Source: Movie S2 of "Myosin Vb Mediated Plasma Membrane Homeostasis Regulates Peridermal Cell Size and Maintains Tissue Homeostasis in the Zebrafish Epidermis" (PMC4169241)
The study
The authors use mutants and morpholino knockdown in zebrafish embryos to test what the actin-based motor Myosin Vb does in the periderm, the outer layer of the two-layered embryonic epidermis.

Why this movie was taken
It is a live recording of the periderm of a myosin Vb morphant (knockdown by splice-site morpholino); a separate movie shows wild-type periderm. The line is Tg(cldnB:lynEGFP): the claudin B promoter drives membrane-tethered EGFP in peridermal cells, so it labels plasma membrane and also membranes inside the cell. Single greyscale panel, confocal (Zeiss LSM 5Live, 63x water objective), embryo anaesthetised in agarose. 100 frames, one every 3 min, from 36 to 41 hours post fertilisation (about 5 h). No clock or scale bar is visible in the first and last frames. Red and yellow dots are drawn on some cells; the text does not explain them, but they probably mark cells to follow.

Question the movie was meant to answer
How do the labelled membranes and the peridermal cells behave over these hours when Myosin Vb is depleted?

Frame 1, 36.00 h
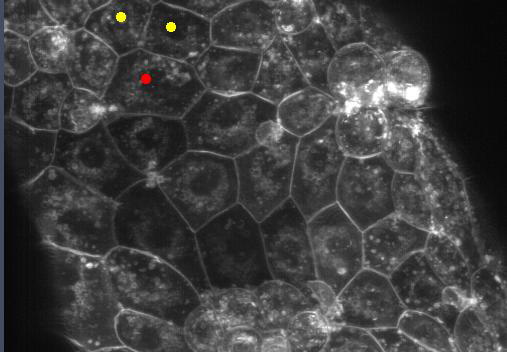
The periderm is the embryo's outermost barrier, a sheet of flat cells sealed along their borders by junctions. Each cell keeps its surface area by balancing membrane taken in by endocytosis against membrane returned by recycling and secretion. In HeLa cells, Myosin Vb binds Rab11a and behaves mainly as a tether that holds endosomes in the actin-rich periphery (PMC2533098). Its knockdown therefore tests whether periderm cells need this traffic to stay broad and flat. Lyn-EGFP reports both sides of the balance, marking the plasma membrane and the membranes inside the cell.

At 36 h the sheet is still continuous, and most cells are wide polygons with shared, fairly straight borders. Their cytoplasm holds many labelled puncta and vesicles, often ringing an unlabelled region that is probably the nucleus. Other cells have already lost the flat form: single cells and clusters are small or rounded, and near the embryo's edge large domes bulge from the surface beside intensely labelled membrane. In Myosin Vb-deficient embryos, rounded periderm cells on the head are mostly retained and flatten again later, and extrusion is rare (PMC8496789), so rounding here need not mean death. Bright, beaded membrane also sits at a corner where several flat cells meet; it could be gathered membrane or a cell with little surface left, and one frame cannot separate these.

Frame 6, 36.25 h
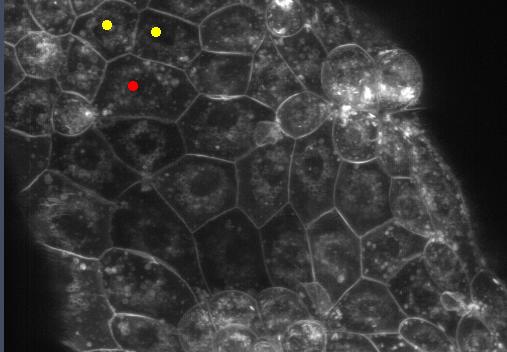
Most of the sheet holds its form over these 15 minutes. The broad cells, including the three marked ones, keep their neighbours, straight borders and scattered puncta, so any imbalance between membrane uptake and return is too slow to resize them yet. The domed and rounded cells also persist, suggesting stable shapes rather than brief blebs.

The clearest change is at a corner where four flat cells meet. The cluster of labelled, vesicle-like profiles there dwindles steadily to about a quarter of its starting area, while the four borders stay closed around it. It may be membrane that had gathered at the corner and is now being internalised or dispersed, or the last exposed surface of a cell disappearing. The tissue drifts, so a focus change could account for some of the fading. Beside the marked cells, a small cell becomes slightly rounder as the bright membrane cluster at its tip loses about a quarter of its area but stays broad. That fits a small loss of spread surface, but does not show whether Myosin Vb-dependent recycling is the cause.

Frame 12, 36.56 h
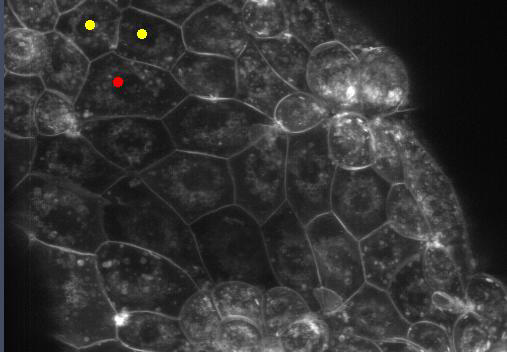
Most of the flat sheet still holds its shape, the three marked cells included, but one contact between large flat cells begins to shrink. At their shared corner the border thickens at 36.35 h, a bright membrane focus flares by 36.40 h and persists, and the contact running from it shortens by roughly a third within a few minutes. Junctional actomyosin is probably contracting the contact, with membrane bunching faster than the cells can clear it. Labelled vesicles already lay just inside the smaller cell, so delivery from within could also feed the focus.

The small or already rounded cells change too. Beside the oval cell near the domes, a small bulb-like profile gives way within about one frame, near 36.40 h, to a diffuse patch tapering to the junction. It could be collapsing or being drawn beneath its neighbours, but the tissue shifts at the same moment, so focus may contribute. The rounded cell under the domes gains a more complete outline, which fits further rounding or a better view of it. The small cell near the marked group again has a broad membrane cluster at its tip, so the earlier shrinkage was a fluctuation, not steady loss.

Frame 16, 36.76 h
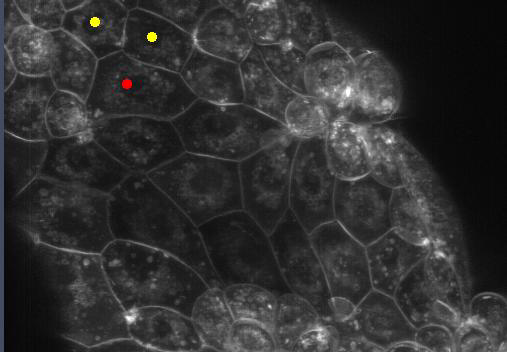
The flat sheet stays intact while the small cells keep changing shape. The oval cell beside the domes loses its tapered end, mostly after 36.66 h, and becomes almost circular, narrowing along its long axis while staying about as tall. It may be pulling in its last spread margin as cortical tension rounds it up. A shortage of returned membrane could favour this, but so could detachment or dying. The flat sheet also shifts toward the domes, so tilt or crowding may exaggerate the change. A small wedge-shaped profile beside the lower cluster likewise becomes rounder.

The cell under the domes does the opposite: it lengthens, its upper outline fades and its internal puncta look stronger. The outline gained earlier was therefore probably a better view rather than lasting rounding.

A marked cell now begins to lose a contact. The border between the right-hand marked cell and its unmarked neighbour toward the embryo's edge shortens by about a third, and by 36.76 h the shrinking contact itself lights up with membrane. The focus between the large flat cells dims but persists on its partly shortened contact. Contraction is thus reaching broad cells, at contacts where membrane gathers, while the middle marked pair still shares a long border.

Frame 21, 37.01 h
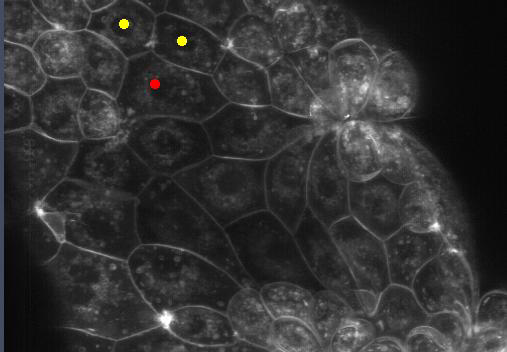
The rounded cell beside the domes now loses its place in the sheet, so its rounding looks like a prelude to collapse or removal rather than a stable shape. It is smaller and flatter at 36.81 h, and by 36.86 h its outline has given way to diffuse labelled membrane. Neighbouring borders then converge on a bright point beneath the domes, and the adjacent flat cells are drawn out toward it. The neighbours are probably closing over the gap, perhaps by actomyosin contraction, which keeps the barrier sealed. Rupture, ingression, extrusion or burial in the deepening crease could each explain the loss, and the drift hides the cell's fate.

Two contacts between broad cells collapse in the same minutes. At the focus between the large flat cells, the remaining border shrinks to nothing between 36.81 and 36.96 h, leaving four cells at one bright point as the focus strengthens. The right-hand marked cell's contact with its neighbour toward the embryo's edge also shortens to a bright spot by 37.01 h. Junctional contraction seems to outrun membrane clearance at both sites. The middle marked pair keeps its border, though a small focus begins to gather near its lower end.

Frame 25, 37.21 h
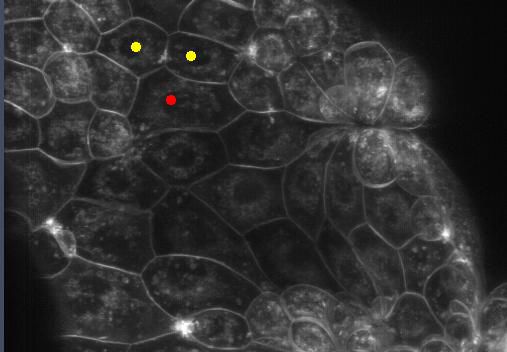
Compact cells keep giving up spread surface while membrane gathers at more contacts between broad cells. The polygonal cell beyond the marked group, toward the embryo's edge, rounds progressively into a smaller ring-like profile by 37.21 h, and the focus at its nearly vanished contact with the right-hand marked cell grows as its outline draws in. Impaired Myosin Vb-dependent membrane return could favour this, but so could higher cortical tension or early extrusion. The small triangular cell at the opposite side of the sheet becomes a compact oval, mostly after 37.16 h. Beside the lower cluster, the wedge-shaped profile loses its outline between 37.06 and 37.21 h and folds into a point that neighbouring borders run into, probably another surface being closed over.

Beside the domes, the diffuse bright patch is replaced by a smooth, rounded bulge. It could be the cell lost earlier being pushed outward, or a neighbour swelling as the tissue shifts. The bright convergence point beneath it dims, leaving a closed crease with no visible gap.

The middle marked pair still shares a border, but the membrane focus near its lower end enlarges and branches. The large-cell focus stays strong at its four-cell point.

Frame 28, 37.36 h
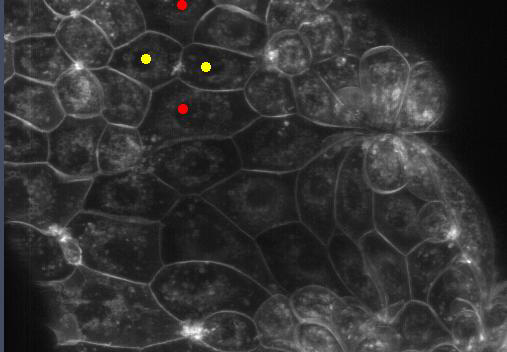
The periderm's broad cells mostly keep their size over these nine minutes, so whatever membrane imbalance Myosin Vb depletion causes acts here at contacts rather than on whole cells. The membrane focus on the border of the middle marked pair becomes larger and brighter while the border stays closed. The small, granular cells beside them also keep their size, so being compact does not by itself mean imminent loss.

The cell that had been rounding toward the embryo's edge does not shrink further. By 37.31 h it shows a fuller, nearly circular outline beside its persistent membrane focus, and it keeps that outline. It has probably settled into a rounded, perhaps bulging form, although a better optical section could sharpen the ring; collapse does not follow rounding at once.

Beside the domes, the smooth bulge fades, as if flattening or leaving focus, while the crease below stays closed. At the four-cell point between the large flat cells, the focus stretches at right angles to the contact that collapsed. That is the direction a new contact would grow in a neighbour exchange, but no new border is visible yet.

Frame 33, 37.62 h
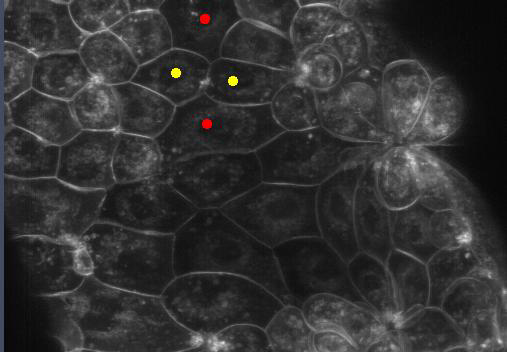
The compact regions keep remodelling contacts while broad cells stay flat. Among the small, granular cells beside the marked group, a short border between two nearby three-cell corners shortens until the corners meet at one four-cell point. A membrane focus appears there by 37.46 h, is clear by 37.52 h, and persists. Junctional actomyosin is probably shortening this contact, perhaps before a neighbour exchange; excess membrane may then bunch up faster than the cells can remove or spread it. No exchange is visible yet.

In the lower cluster, the membrane focus strengthens and flat-cell borders radiate from it more sharply, as if neighbours are pulled toward a vanishing contact or extrusion site. The rounded cell toward the embryo's edge gains a smaller inner ring by 37.57 h, which may be a shrinking surface margin above a bulging body, or just a new optical section.

The four-cell point between the large flat cells appears to resolve: its focus splits by 37.52 h into two clumps that move apart with the tips of the two cells that had lost contact. This is the geometry of a finished neighbour exchange, about half an hour after the collapse, although the new border between the clumps is faint. Whether Myosin Vb loss drives any of this remains open.

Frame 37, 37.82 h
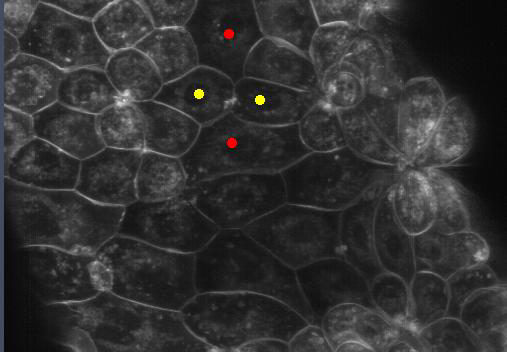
The compact periderm cells keep drawing in around shared membrane hubs, while most broad cells still hold their area. In the lower cluster, the two small cells that taper toward the hub shorten over these 12 minutes into blunt teardrops. Cortical tension may be winning over spreading, made easier if depleted Myosin Vb returns too little membrane. The hub dims, though, so shortening does not simply pile membrane there; drift and refocusing could contribute to the dimming.

Among the granular cells, the larger multicellular focus brightens by 37.72 h and becomes spiky, which fits membrane gathering or folding at tightly drawn contacts. The nearby four-cell point stays unresolved: no new border grows out, so neighbour exchange remains unproven.

Of the four marked cells now in view, the two in the middle still touch across a contact bearing a persistent, ragged membrane cluster. This contact is now roughly a quarter shorter than at 36.9-37.2 h, a slow contraction that began after the membrane started to gather. The tips at the large-cell exchange separate further as that site drifts to the edge of the field.

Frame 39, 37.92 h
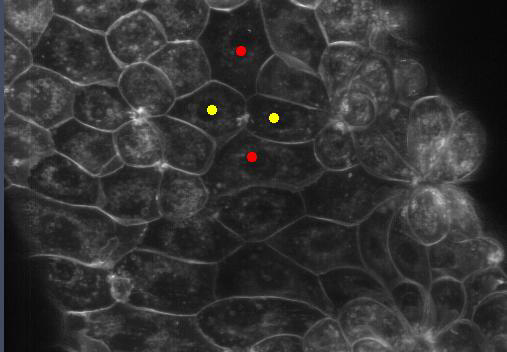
The periderm keeps its broad cells flat while membrane accumulations at their corners continue to grow or fluctuate. At the four-cell point among the granular cells, the membrane focus becomes larger and spiky by 37.87 h, then stays bright and slightly more compact. The corner remains unresolved, so membrane may be bunching where contracted junctions have stalled. The exchange site between the large flat cells drifts out of view, so the later fate of its two membrane clumps is not recorded.

The small, intensely labelled profile between flat cells far from the domes shrinks modestly, consistent with some loss of exposed surface. It may not be an ordinary periderm cell, since similar small bright cells sit among the flat ones in the wild-type movie. In the lower cluster, the two teardrop-shaped cells keep shortening toward the hub, so their contraction is sustained. The central marked pair keeps its short contact and membrane cluster.

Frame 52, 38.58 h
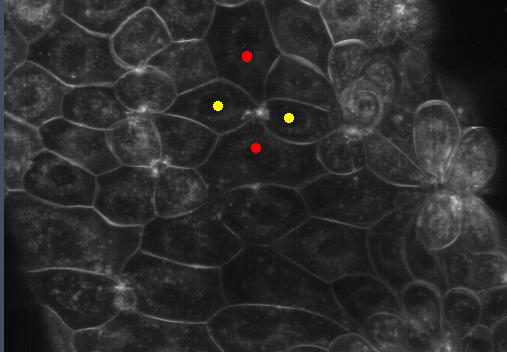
The central marked pair is now losing its shared contact, after an hour of slow shortening. At 38.07 h the border is still visible at more than half its earlier length; by 38.12 h what remains is buried under a brighter, wider membrane cluster, and by 38.58 h the borders on either side converge on that cluster. The two cells taper and move apart while the flanking marked cells draw closer across it. This is the geometry of a neighbour exchange, probably driven by junctional actomyosin, but no new border between the flanking cells is resolved yet. The cluster grows several-fold as the junction shrinks, so excess membrane may gather faster than it is internalised or redistributed; whether Myosin Vb depletion slows its clearance is untested here.

Among the granular cells, the four-cell focus swells into a rosette of vesicle-like profiles by 38.12 h and persists, still unresolved. The larger hub nearby dims, while the rounded cell above it and the next cell beyond shorten their contact to a bright point. The small labelled profile between distant flat cells fluctuates in brightness but keeps most of its outline, and its neighbours stay sealed around it.

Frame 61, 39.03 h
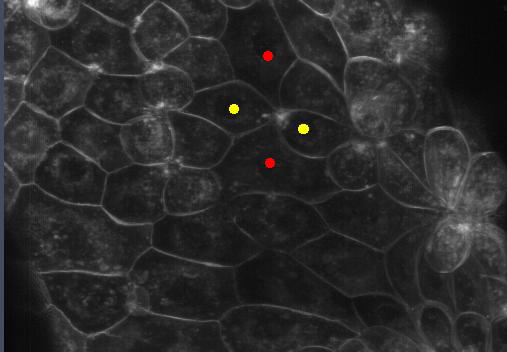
The central junction has stalled: the middle marked pair still meets at a point, and no resolved border grows between the flanking cells. It also becomes more crowded, because the right-hand marked cell's short remaining border with the upper flanking cell shrinks away by about 39.03 h, bringing an unmarked cell to the same point. The membrane cluster there shrinks and dims after about 38.83 h, leaving a bright mass beside one cell and small puncta in its partner's tip. Endocytosis or redistribution may be clearing excess membrane, so accumulation is not simply progressive. The granular-cell rosette also fades gradually without resolving.

Beside the domes, the nested, ring-like profiles give way by 38.83 h to a swirled, enlarging form, then to one broad, rounded bulge. A compact cell is probably swelling or rising over its neighbours, although tissue drift could bring a different level into view.

A corner between flat cells beyond the granular group drifts into view by 38.83 h already carrying a modest membrane focus, so clusters can sit at corners of cells that still look broad. The small profile between distant flat cells loses its bright focus but keeps a faint outline, so it has not simply closed.

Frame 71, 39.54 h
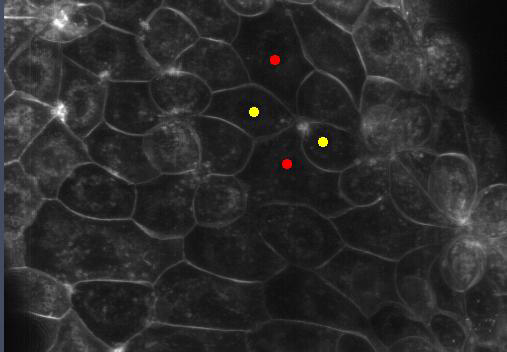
A broad periderm cell is now losing spread surface, so narrowing is no longer confined to the compact cells. The cell beyond the granular group, whose corner already carried a modest focus, loses a whole contact with the flat cell on its outer side: the border shortens little until 39.18 h, then is gone by 39.28 h, leaving a four-cell point where an intense membrane focus flares and keeps enlarging to 39.54 h. The cell narrows by about a quarter over the interval, while adjoining borders stay closed and a second focus brightens at its opposite upper corner. The cells just below keep their width, so drift alone does not explain the narrowing. Junctional contraction may be gathering membrane there; reduced Myosin Vb-dependent redistribution could add to the excess, but this movie cannot test it.

The marked junction remains stalled: its membrane cluster compacts into a rounded mass, without a resolved new border between the flanking cells. The granular rosette disperses further while a neighbouring cell rounds up. Beside the domes, the single bulge gives way to overlapping outlines, so it was not steady swelling. The small profile between distant flat cells fades into their border, consistent with closure or a focus change.

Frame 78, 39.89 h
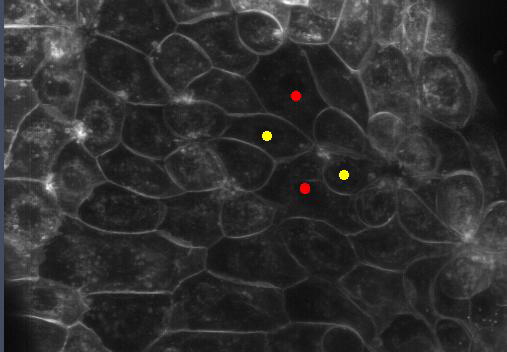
The sheet beside the right-hand marked cell is puckering, so contact remodelling now reaches the edge of the marked group. A rounded, unlabelled pit opens at 39.74 h where this cell meets the compact bulging cells. By 39.79 h it is a narrow slit, and the surrounding borders taper toward it. Neighbours are probably closing around a lost or sinking contact, perhaps by actomyosin contraction. A deep fold dipping out of the optical section would look similar, so an open breach is not shown.

The diffuse bulge next to the pit gives way by 39.84 h to smaller rounded outlines. The dome at the embryo's edge turns from blurred to sharp in the same minutes, so much of this is probably a change of optical level rather than rounding.

At the marked junction the membrane mass loosens and dims, strands above the right-hand cell run toward the pit, and the left-hand cell's tip is pulled slightly away from the mass, a first hint that the stalled point is resolving. Beyond the granular group, another border between flat cells gains a strong membrane focus within one frame, at 39.89 h, and shortens as it does. Most broad cells below stay flat; whether Myosin Vb depletion weakens the pit site remains open.

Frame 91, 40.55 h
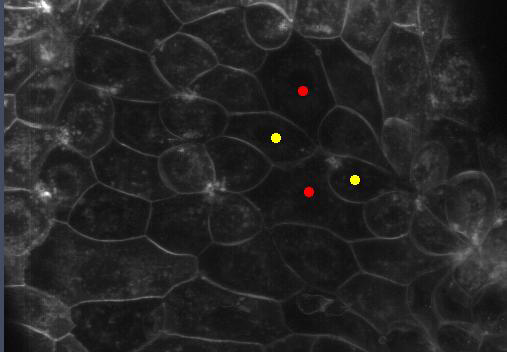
The periderm closes the pit beside the right-hand marked cell, which argues against a lasting breach there. By 39.99 h surrounding borders converge on diffuse labelled membrane, and by 40.14 h this is a compact focus that persists. The marked cell tapers toward it like a teardrop, and the loose strands above it give way to a clean border. Actomyosin contraction has probably cinched the neighbours together and drawn slack membrane taut. The nearby bulging cell also narrows into a wedge.

The large domed cell at the embryo's edge loses its sharp outline after 39.99 h as a dark shadow covers its lower side, but its ring of internal puncta persists. It looked just as blurred before 39.79 h, so it has probably left the optical section rather than collapsed.

The granular-cell rosette tightens into a bright hub again, so its dispersal was reversible, while the foci at the flat cells beyond it loosen into scattered vesicles by 40.55 h. At the marked junction the membrane mass stays in the right-hand cell's tip, and the gap to its former partner widens. The lower flanking cell now reaches an unmarked cell through that gap, so a short new contact is forming. Any dependence on Myosin Vb remains unproven.

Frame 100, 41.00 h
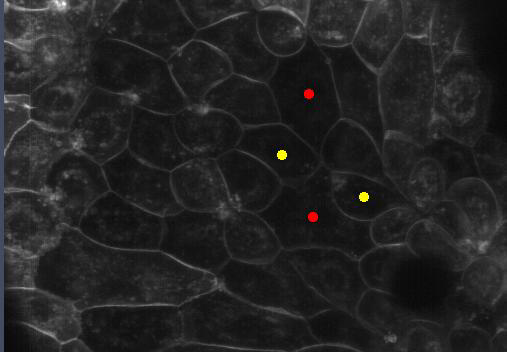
The periderm's broad cells are still rearranging contacts at the end. The short border separating the tips of the marked pair lengthens a little further, to about half the length of the contact they lost. It runs between the lower flanking cell and an unmarked cell above the right-hand marked cell, so the stalled junction is resolving slowly, although a full contact between the two flanking marked cells is not clear. The membrane mass spreads into a fainter patch within the right-hand cell's blunter end, so gathered membrane may be redispersing as tension eases.

A second broad-cell contact collapses below, abruptly. The blunt end of the long flat cell has shortened only slowly by 40.85 h, then collapses to a four-cell point within one three-minute frame, by 40.90 h, with a membrane focus flaring at once and already weaker at 41.00 h. Such speed suggests a sudden contractile pull with membrane bunching as a consequence, rather than a slow shortage of membrane alone. The granular hub loosens.

The dark disc at 41.00 h blots out borders within one frame, so it is more likely a shadow from overlying material than a breach. Nothing in this movie alone ties these contractions to Myosin Vb.

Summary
The periderm seals the embryo with flat cells whose surface area depends on balancing membrane uptake against return. From 36 h, this Myosin Vb-depleted sheet mixed broad, flat cells with compact, rounded or domed ones. One compact cell beside the domes rounded by 36.76 h and lost its outline by 36.86 h, while neighbouring borders converged on its site; a wedge-shaped profile folded away by 37.21 h. Broad cells remodelled almost as early. A contact between large flat cells gained a membrane focus at 36.40 h, collapsed to a four-cell point by 36.96 h and seemed to resolve into a neighbour exchange from 37.52 h. The right-hand marked cell lost an outer contact by about 37.01 h. The middle marked pair's contact gathered membrane from about 37.0 h, shortened slowly, was buried in a membrane cluster by 38.12 h, stalled at a point, and was separated by a gap that widened from about 39.7 h. Other contacts collapsed quickly, by 39.28 h and 40.90 h, each with a flare of membrane. A pit beside the marked group closed by about 40.0 h. Junctional actomyosin probably drove these contractions. No lasting breach was seen.

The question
The movie answers partly. Labelled membrane repeatedly gathers at corners and shrinking contacts, then often disperses, while some cells round and most broad cells stay flat. Compare 36.00, 37.01, 37.82, 39.03 and 41.00 h. In the wild-type movie the central cells stay polygonal, keep their neighbours and straight borders, and show no comparable contact collapse in the frames compared; but it covers 43–48 h in a different embryo. It also contains small, intensely labelled cells, one of which breaks up, so such profiles are not specific to the knockdown. Internal puncta show no clear build-up; the overall fading is probably largely bleaching, since wild type fades by about half too. Other work on Myosin Vb-deficient periderm reports increased endocytosis, perinuclear endosome accumulation, and rounded cells that are mostly retained, with little extrusion (PMC8496789). This movie does not show which trafficking step fails or that it causes the collapses; that needs rescue, age-matched controls and compartment markers.

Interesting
First, membrane gathers where contacts shrink, at least five times here. Some foci flare within one or two frames; between the marked cells the focus came before most of the shortening. Junction contraction may outpace membrane removal. I am fairly sure of the association, unsure of the cause. Imaging myosin II with Rab5 and Rab11 markers, in wild-type and morphant embryos, could test it.

Second, exchanges run at different speeds: the large-cell junction began to separate about half an hour after collapse, the marked one stayed at a point for about an hour or more, and the granular one never resolved. New-junction growth may need delivered membrane, but crowding of a fifth cell at the marked junction could also stall it. I am moderately sure of the timing. Exchange times in wild type, morphants and rescued embryos, plus laser cuts to measure tension, would help.

Third, individual cells round or lose surface while broad neighbours persist, although knockdown should reach all cells. Uneven depletion, prior cell state or local tension could matter. The heterogeneity is clear; its origin is a guess. Mosaic rescue, with three-dimensional imaging and a death marker, could separate autonomous rounding from extrusion or burial.

